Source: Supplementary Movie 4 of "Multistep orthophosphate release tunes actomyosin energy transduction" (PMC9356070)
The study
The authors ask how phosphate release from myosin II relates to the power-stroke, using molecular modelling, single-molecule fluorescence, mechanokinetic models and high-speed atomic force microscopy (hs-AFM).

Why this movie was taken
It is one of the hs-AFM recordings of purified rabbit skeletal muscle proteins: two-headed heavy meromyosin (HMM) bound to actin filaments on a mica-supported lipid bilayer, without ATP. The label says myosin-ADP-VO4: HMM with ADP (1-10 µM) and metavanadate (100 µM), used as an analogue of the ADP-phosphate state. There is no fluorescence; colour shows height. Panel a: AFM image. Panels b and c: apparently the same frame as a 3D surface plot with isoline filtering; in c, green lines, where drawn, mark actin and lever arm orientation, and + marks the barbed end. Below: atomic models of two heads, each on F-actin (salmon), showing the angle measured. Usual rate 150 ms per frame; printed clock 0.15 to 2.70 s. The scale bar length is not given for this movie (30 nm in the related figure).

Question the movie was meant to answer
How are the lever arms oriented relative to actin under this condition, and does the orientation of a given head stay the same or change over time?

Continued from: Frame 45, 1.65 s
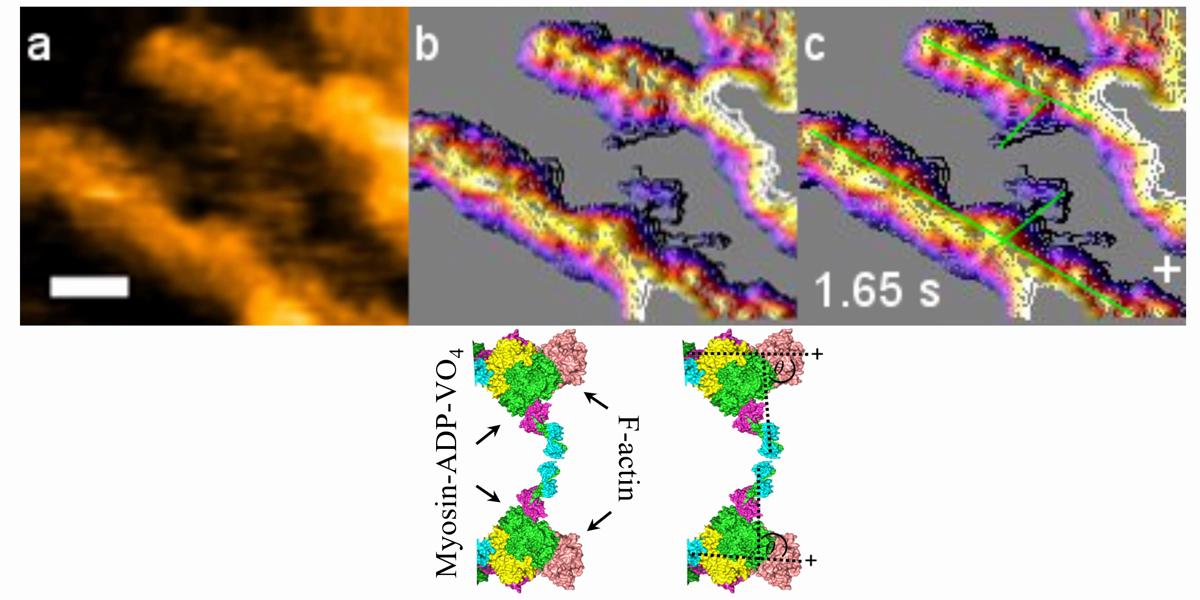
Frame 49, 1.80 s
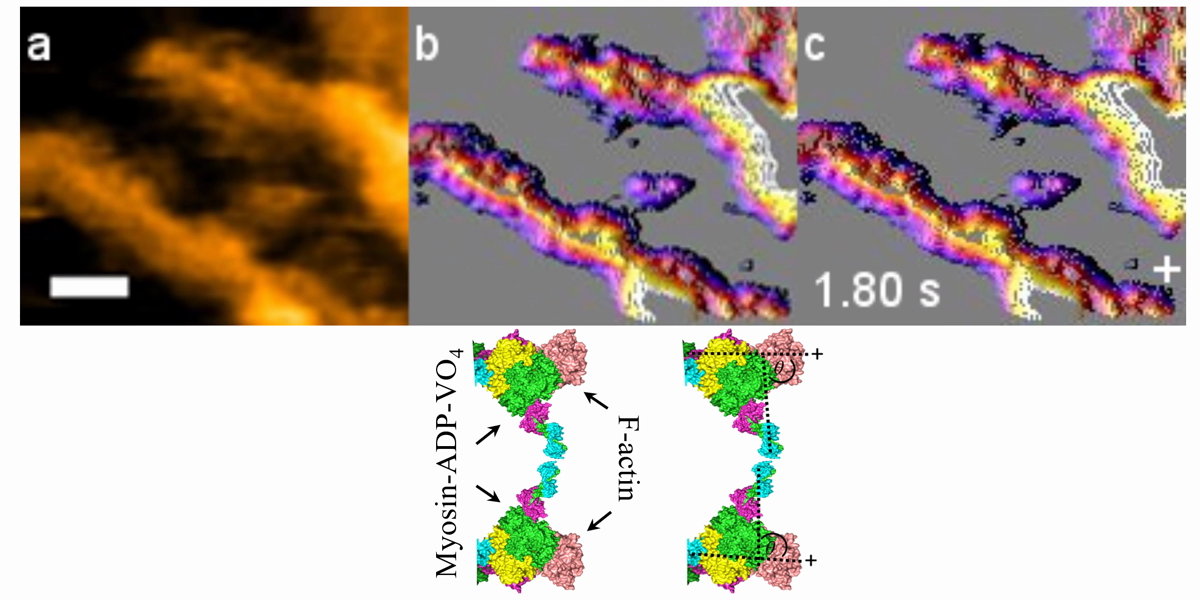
No lever is traced on either filament now, so this scan neither extends nor refutes the past-perpendicular posture, but actin probably keeps at least one head on each filament. On the lower filament the shoulder where the 70° lever was rooted persists as a rounded bump. Near that lever's former tip, the faint, streaked material has become a compact, raised patch, joined to the bump by only a thread in the filtered surface.

The patch could be the far end of the lever, or the partner head of the same HMM, held still long enough to be scanned. A loose molecule resting on the bilayer is also possible. It recalls the knob at 0.45 s, and supports the idea that this region holds mobile protein that pauses intermittently.

Beneath the upper filament a short spur remains near the former lever, with diffuse material in the raw image. Both filaments look narrower in the filtered surface, perhaps because of the height cut-off, so the missing levers do not demonstrate detachment.

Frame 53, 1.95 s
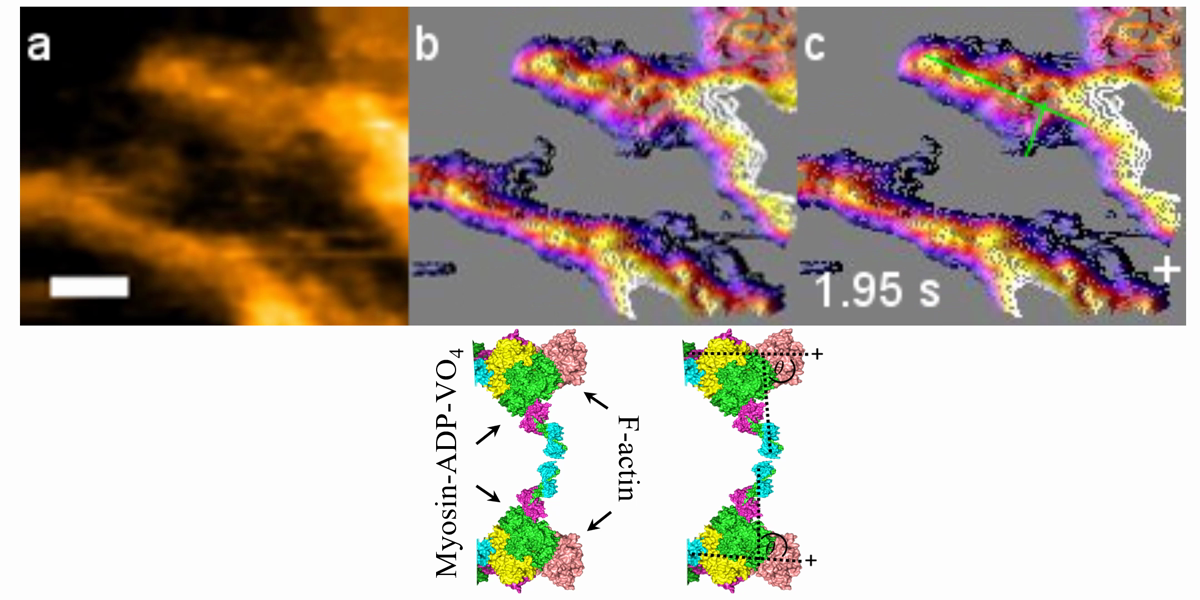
The upper filament again shows a resolvable lever, supporting my view that its missing trace at 1.80 s was not detachment. It stands at about 85° to the barbed-end direction, where the short spur has become a broader projection. That is close to the near-perpendicular models and the 80 to 90° traces at 0.30 to 0.75 s. If it is the 110° head from 1.65 s, its lever has tilted back by about 25°, a change that thermal bending, a partner head or the choice of axis could explain.

The lower filament's left part has swung away from the upper filament by about half a scale-bar length, while its barbed-end side and the tall material beside the upper filament stayed in place. Scan drift would have moved them together, so actin itself is probably loosely held on the bilayer and pivoting. Low material now arches from this part, perhaps a mobile lever or loose protein.

The compact patch is gone, with only low, streaked material near the persisting shoulder. Whatever formed it was probably paused only briefly, so a stably positioned partner head now looks less likely.

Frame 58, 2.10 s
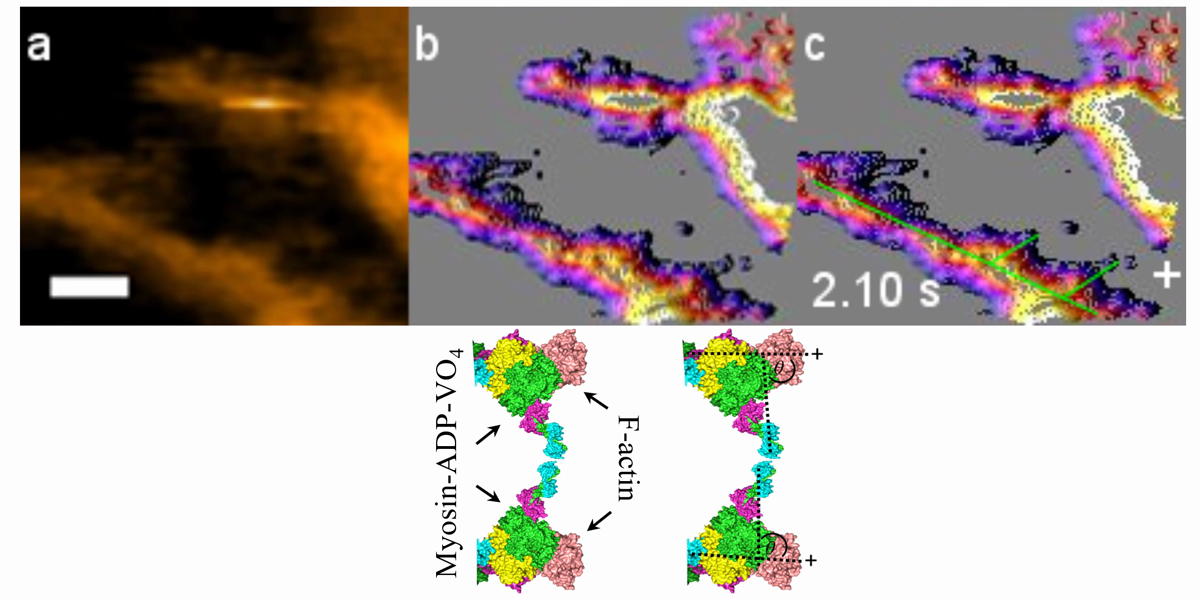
The lower filament again carries two resolved levers, both leaning toward the barbed end at about 55 to 60° and nearly parallel, as at 0.60 s. The first rises from the persisting shoulder, so a head probably stayed bound there while its lever was unresolved. If it is the head traced at 70° at 1.65 s, the further lean is small. Because the levers do not converge, they may belong to different HMMs, although the outer part of the second is faint and broken. The recurrence suggests that this moderate lean is a commonly visited posture, less primed than the near-perpendicular models.

On the upper filament, a tall, narrow feature crosses actin where the 85° lever was rooted. Protein probably rose or landed under the tip for only a few scan lines, although a tip disturbance is possible. Diffuse material still hangs beneath it, so the missing trace does not show detachment. The dimming elsewhere probably reflects height rescaling.

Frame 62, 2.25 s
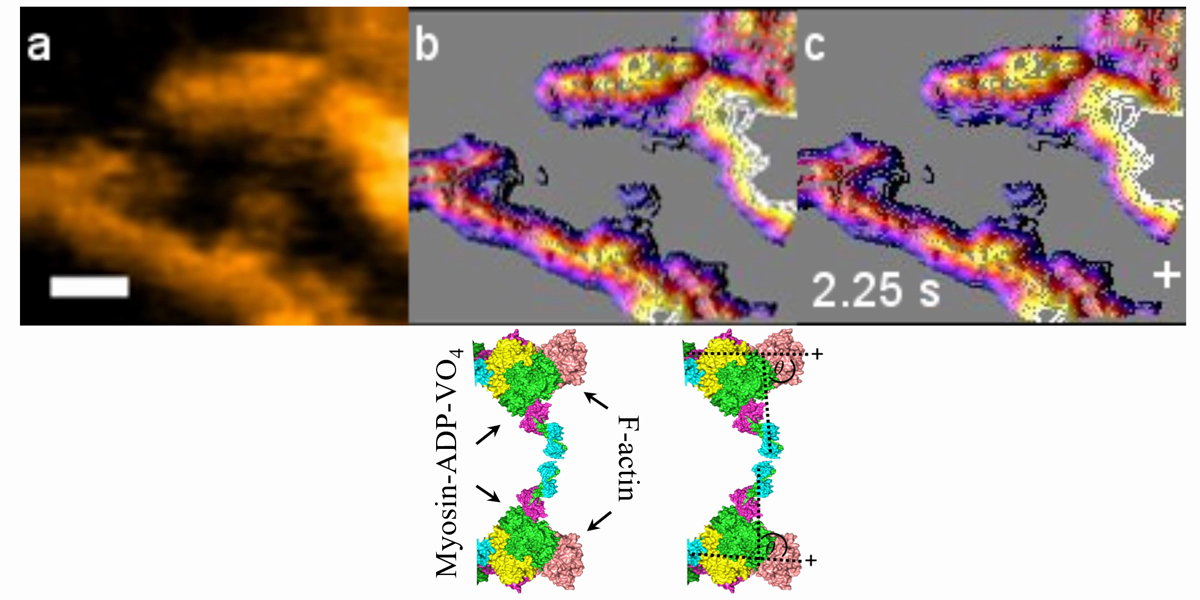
Part of the upper filament itself has moved, so actin here is probably poorly anchored to the bilayer. Its pointed-end stretch has pivoted by roughly 20°: the pointed tip has moved toward the lower filament and the other end away from it, while the taller material it joins stayed nearly in place. Scan drift would have moved both, so tip force or strain from bound HMM are likelier causes. The tall feature has gone, confirming its brevity.

No lever is traced on either filament, so the moderate lean at 2.10 s is neither extended nor refuted. On the lower filament the shoulder that carried the first leaning lever persists. A compact patch has reappeared in the gap beyond it, linked to the shoulder only by faint material in the raw image and isolated in the filtered surface. This resembles the patch at 1.80 s, so I was too quick to discount a partner head at 1.95 s: a tethered head or lever tip that pauses intermittently would return near the same place, though a loose molecule could too. Nearer the barbed end, a blunt lobe splits from actin where the second lever was rooted. On the left part, diffuse material has resolved into a short prong slanting toward the barbed end, possibly a head or lever.

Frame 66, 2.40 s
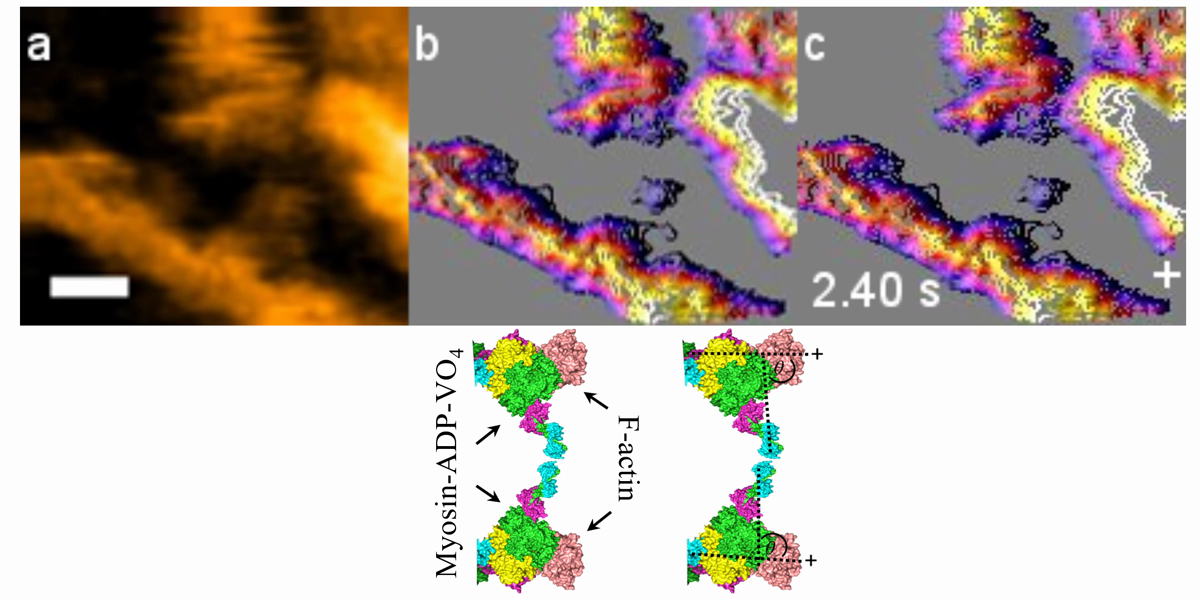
The upper filament's pointed-end stretch has lost its straight, filament-like form, so the pivot at 2.25 s has probably gone on to bending, lifting or the start of a break in actin. Only a slanting, ragged spur nearer the lower filament can be followed, still joined to the taller material on its barbed-end side. A broad mass of tall, jagged material now lies on the side away from the gap. It could be displaced actin, HMM or both, moving under the tip during the scan. It spans many scan lines and lies beside the filament, unlike the narrow feature at 2.10 s. With no lever traced on either filament, lever orientation is untested here.

On the lower filament the shoulder persists, so a head probably remains bound there. The patch beyond it has lasted a second scan, displaced toward the barbed end by about half its own width, with faint, streaked material toward the shoulder. Staying near one root while shifting modestly favours a tethered partner head or lever end over a passing molecule. The left prong and the lobe nearer the barbed end now merge with a broader filament, perhaps because levers lie closer to actin, although height rescaling may contribute.

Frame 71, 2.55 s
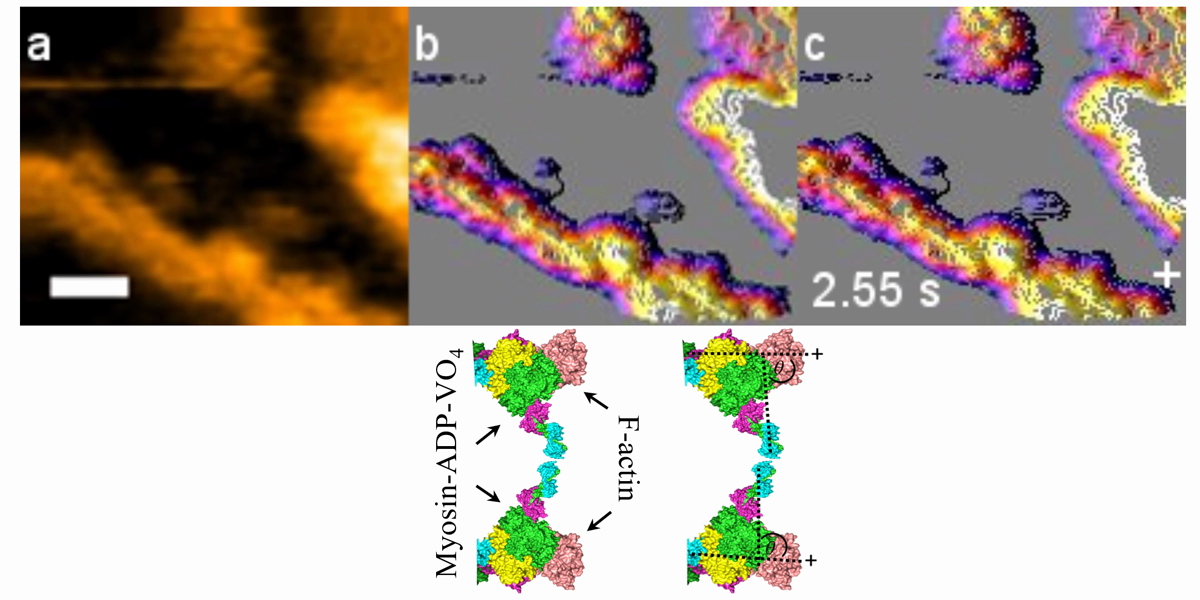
The upper filament has lost its continuity in this scan. The slanting spur that still joined the taller material at 2.40 s is gone, and a bare gap now separates that material from a compact mass on the side away from the lower filament. Actin has probably broken or lifted here, carrying any bound HMM with it. The mass ends at a scan-wide streak, so the tip may have displaced the stretch or failed to track it.

The heads on the lower filament probably remain bound while the parts extending from actin keep moving, although no lever is traced, so orientation is again untested. The shoulder persists as a rounded knob, and the patch beyond it has lasted a third scan, slightly closer to actin and more elongated. This recurrence near one root strengthens the case for a tethered lever end or partner head, although the connection is still barely resolved.

A second, smaller patch now lies beside the left part of this filament, joined by a thread in the filtered surface and faint material in the raw image. It could be another mobile lever or partner head pausing, or a loose molecule.

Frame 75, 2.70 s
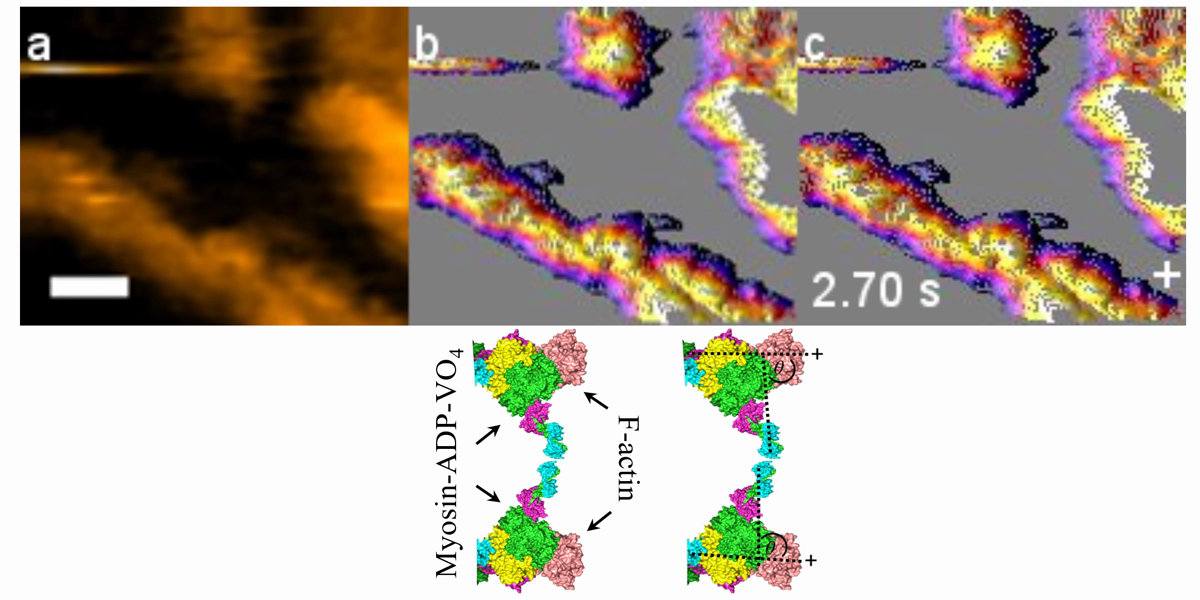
The heads on the lower filament probably stay bound to the end of the movie, with their outer parts now lying closer to actin. The shoulder persists, but the compact patch beyond it has given way to a thin, low lobe that joins the shoulder in the filtered surface. The left patch has likewise become a short prong continuous with actin. Both changes favour mobile lever ends or partner heads over loose molecules, although a changed height cut-off could also join them. Two short, bright streaks on the left part of this filament suggest protein flicking briefly under the tip.

The break in the upper filament persists into a second scan, so it was not a one-scan loss of tracking. Ragged material extends from the isolated mass toward the gap without rejoining the taller material, as loose actin or HMM would. The site that carried the upper levers has therefore been lost or displaced, and their orientation can no longer be followed.

No lever has been traced since 2.10 s. Earlier traces, from about 30 to 115°, suggest loosely held levers rather than one fixed posture, but uncertain head identity and unseen vanadate occupancy leave stroke and thermal bending unseparated.

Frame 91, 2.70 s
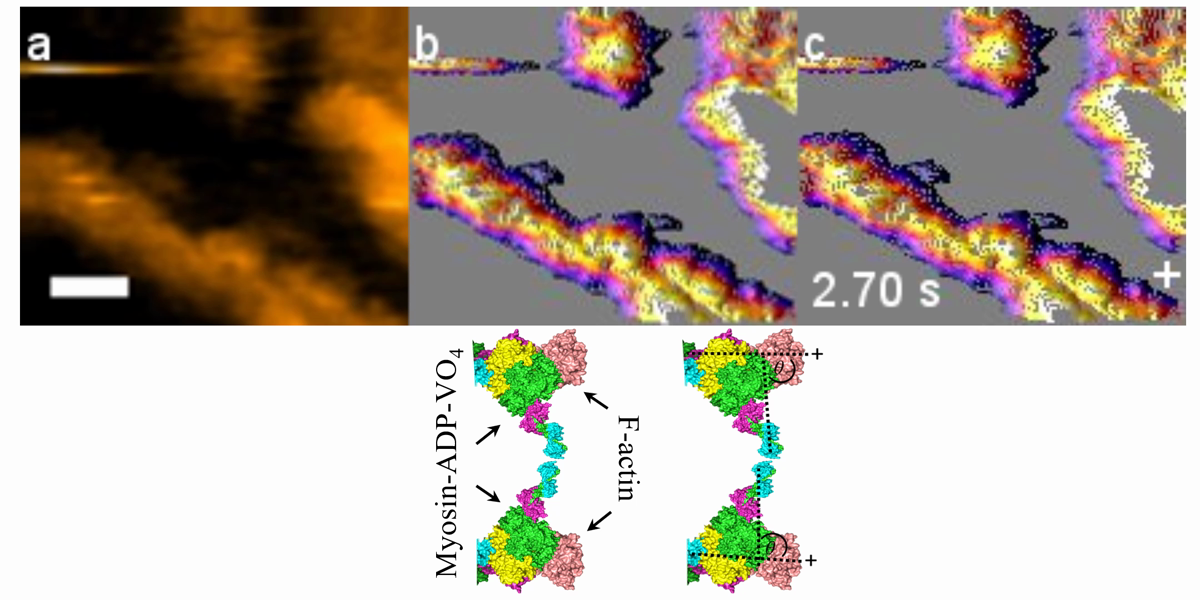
The actomyosin system shows no change here, because the printed clock stays at 2.70 s and both filaments, the shoulder with its thin lobe, the left prong and even the brief bright streaks on actin repeat exactly. Mobile protein would not reproduce such streaks in a fresh scan, so this is the same scan held on screen, not evidence that heads or levers stayed still. It therefore adds nothing on how long a lever keeps its orientation, and the persistence of the lobe and prong beyond one scan remains untested.

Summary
In the working cycle, myosin's head holds ADP and phosphate, binds actin and swings its lever toward the barbed end. Here, without ATP, vanadate stands in for phosphate and repeated cycling is not expected. HMM projections occupied both filaments from 0.15 s, with traced levers leaning about 50-60° to the barbed-end direction. At 0.60 and 0.75 s a near-perpendicular lever on the upper filament coexisted with leaning ones below, and at 0.90 s one filament carried both postures. By 1.05 s angles spread over 55-80°, and at 1.50-1.65 s an upper lever was traced past perpendicular, at 110-115°. Traces came and went while bumps often persisted on the lower filament, so heads probably stayed bound as their levers moved beyond what a 150 ms scan resolves. Two leaning levers reappeared at 2.10 s, the last traces. Afterwards compact patches paused beside the lower filament, while the upper filament's pointed-end stretch pivoted (2.25 s), lost its form (2.40 s) and separated (2.55 s).

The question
Partly answered. The traced levers do not share one orientation: they range from about 30° (0.45 s) to 115° (1.50 s), and 10 of 28 stand at 75° or more. The mixture on one filament at 0.90 s cannot come from a polarity difference between filaments. In the paper's ADP-only movie (Supplementary Movie 2), nearly all the traces I measured lie at about 45-70°, so the near-perpendicular postures seem to go with vanadate. That fits crystal structures with ADP and vanadate, where the lever is primed (reviewed in PMC12689349).

Whether a given head changes is less certain. The best case is the upper lever: its traced root stayed within about a quarter of a scale-bar length along actin from 0.15 to 1.35 s while its angle went from about 55° to 90° and back to 65°. The jump to 115° came with a larger root shift, so it could be another head. The traces are the authors' fits to faint projections. With vanadate occupancy unseen, the movie cannot show a power-stroke with the phosphate analogue still bound.

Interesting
First, compact patches recurred beyond one shoulder of the lower filament (1.80, 2.25-2.55 s), then gave way to a lobe (2.70 s). They could be a partner head or lever end pausing on a tether. I am moderately confident; single-headed S1 and faster, gentler scans would test this.

Second, the upper filament's pointed-end stretch came apart from its neighbour by 2.55 s and stayed apart at 2.70 s. Actin may have broken, bent or lifted, through poor anchoring, tip force or strain from HMM. I am confident of the disruption, unsure of its cause. The lower filament's left part also pivoted by 1.95 s, which favours loose anchoring. Varying tip force and imaging bare or phalloidin-stabilised actin would help.

Third, the 55-60° lean recurred at 0.15, 0.60 and 2.10 s, and matches the mean of about 57° in the ADP-only movie. It might be the posture of heads that have lost vanadate, or that hold it away from the active site, where phosphate too may pause (PMC13044453). My confidence is moderate for the posture and low for its cause; blinded tracing and a readout of bound vanadate would test it.

